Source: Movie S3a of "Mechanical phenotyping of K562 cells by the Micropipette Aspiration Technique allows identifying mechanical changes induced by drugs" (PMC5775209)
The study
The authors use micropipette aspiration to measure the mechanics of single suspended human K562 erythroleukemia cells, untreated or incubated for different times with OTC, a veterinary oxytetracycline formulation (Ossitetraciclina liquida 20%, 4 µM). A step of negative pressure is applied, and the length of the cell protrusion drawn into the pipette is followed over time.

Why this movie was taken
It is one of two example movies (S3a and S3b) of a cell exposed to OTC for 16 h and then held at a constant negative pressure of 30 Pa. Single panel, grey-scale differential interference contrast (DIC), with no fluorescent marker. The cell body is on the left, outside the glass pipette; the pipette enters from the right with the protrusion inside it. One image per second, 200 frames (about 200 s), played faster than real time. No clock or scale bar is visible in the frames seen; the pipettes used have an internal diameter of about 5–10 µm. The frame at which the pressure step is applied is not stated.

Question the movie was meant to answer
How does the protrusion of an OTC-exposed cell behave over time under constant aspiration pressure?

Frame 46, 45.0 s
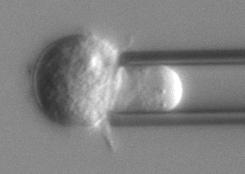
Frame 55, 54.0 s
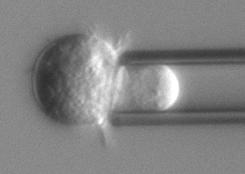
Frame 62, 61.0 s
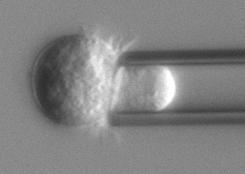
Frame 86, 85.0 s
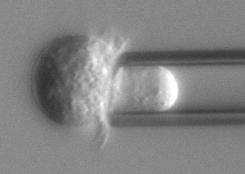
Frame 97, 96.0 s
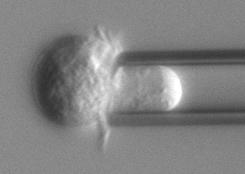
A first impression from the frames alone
The protrusion alternates between retraction and renewed creep under nominally constant suction. Seen: the tip turns back near 34 s, bottoms near 69-73 s, peaks again near 117 s, bottoms near 150-154 s, then advances to the longest length near 196 s. Like turnarounds are about 80 s apart. Established: a passive viscoelastic body under a constant load slows or keeps flowing and does not repeatedly reverse. Inference: cortical actomyosin tension probably rises and falls as a mechanochemical oscillator. Two cycles in one cell do not prove a rhythm, and pressure is not displayed.

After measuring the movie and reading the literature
Sucked-in cell repeatedly pulls back under steady suction
In this one recording, a leukaemia cell held in a pipette under nominally steady suction twice pulled its tongue back and twice let it creep in again; the paper already reports this behaviour, plots what looks like this very recording, and shows it stopped in three similar cells given a myosin inhibitor.

What was not tested comes first: this movie carries no pressure log, no myosin or actin signal and no inhibitor. The motion is seen; its cause in this cell is inferred.

A suspended cell drawn into a pipette by constant suction should, if passive, only flow inward ever more slowly. This one cell does not. Its tongue creeps in, pulls back, creeps in, pulls back less far and then reaches its greatest length. Peaks fall at 32 and 117 s, troughs at 72 and 149 s. The two retractions are 12.5 and 7.4 px against about 0.5 px of noise, the pipette is still, and a second tip estimator agrees at r = 0.998. The observation is confirmed.

Of five other movies, one (S3b) shows a smooth reversal and recovery, and S2 reverses after abrupt bleb jumps; S1, S4 and S5 do not show the pattern. The last falls in S3b and S2 are not counted, since suction was being released.

The best explanation is active contraction of the actomyosin cortex. In the paper, blebbistatin replaced oscillation with continuous creep in 3 of 3 cells shown, pressure was flat in 3 of 3 oscillating traces with a log, and oscillation returned when one cell was aspirated again. Drifting suction and a hidden bleb cycle remain possible but less likely here. What sets the pace is untested.

Several results speak against a wider claim. Three of 20 untreated cells oscillated, against 8 of 21 at 16 h, so the behaviour is not specific to the drug. First peaks range from about 20 to 70 s between oscillating cells, and the repeat run of the cell in Fig. S13 slips by about 20 s. An 80-s clock is therefore not supported.

None of this is new. The movie legend states the oscillation and the blebbistatin effect, Fig. 8 draws the state, and the black points of Fig. S13 follow my track closely, so this recording is very probably already plotted. The nearest other paper opened, on mouse blastomeres, describes spontaneous cortical waves on a similar time scale.

One by-product concerns labels: S3a and S3b are called 16 h, but the matching traces are labelled 12 h (Fig. S13) and 6 h (Fig. 7a). I found no matching curve among the 12 h or 16 h examples, so this stays open and rests on matching by eye.

Verdict: real, correctly seen, plausibly interpreted as contraction, over-read as a rhythm, and already the paper's own result.

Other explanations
1) Drifting suction: not excluded for this movie (no log). Against: 3 of 3 logged oscillating traces flat; 3 of 3 blebbistatin cells and untreated S1 creep steadily in the same set-up. About 6%.
2) Image or stage artefact: static pipette, two estimators agree. Under 1%.
3) Bleb and cortex re-assembly cycle: S2 and part of Figs S14 and S15 show abrupt jumps. Here the advance is smooth at about 0.3 px/s and no bare cap was seen, but sub-resolution detachment cannot be excluded. About 10% as main driver, still actin-based.
4) Wall adhesion, slip or leak: coated pipettes and the blebbistatin result speak against it; not tested in this movie. Under 3%.
5) Passive viscoelastic ringing: inertia is negligible at this scale (established knowledge). About 0%.

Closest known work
PMC5775209 (source, opened: text, figures, supplement): same cells, same phenomenon, very probably the same recording, same proposed cause with a blebbistatin test. Left as new: nothing, except that the period is not analysed there. PMC8982894 (opened, passages): mouse blastomeres show periodic cortical contraction waves with period falling from about 150 to 80 s, and it cites pulses of 60-200 s; same time scale and actomyosin basis, but spontaneous waves in embryos, aspiration used only for tension. Not opened, abstract openings only: PMC4709586 (actomyosin droplets oscillating without clear period), PMC5354522 (RhoA pacemaker in C. elegans). Brugues et al. (source ref. 61) not available here, known only through the source's description.

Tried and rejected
Mouth-edge or camera drift as source of the reversals: rejected. Coupling of the rear to the tip: r = 0.94 in the first 30 s, -0.03 afterwards; edge unreliable, no claim. Last falls in S3b and S2 as active retractions: rejected, they coincide with pressure release in Figs 7a and 2c. Fixed rhythm: rejected on Figs S10-S13. Finding S3a among the 16 h or 12 h example curves: no match seen. Fig. S13 was matched by eye, not digitised. Pressure for this recording, a passive control and a ROCK inhibitor cannot be tested here.

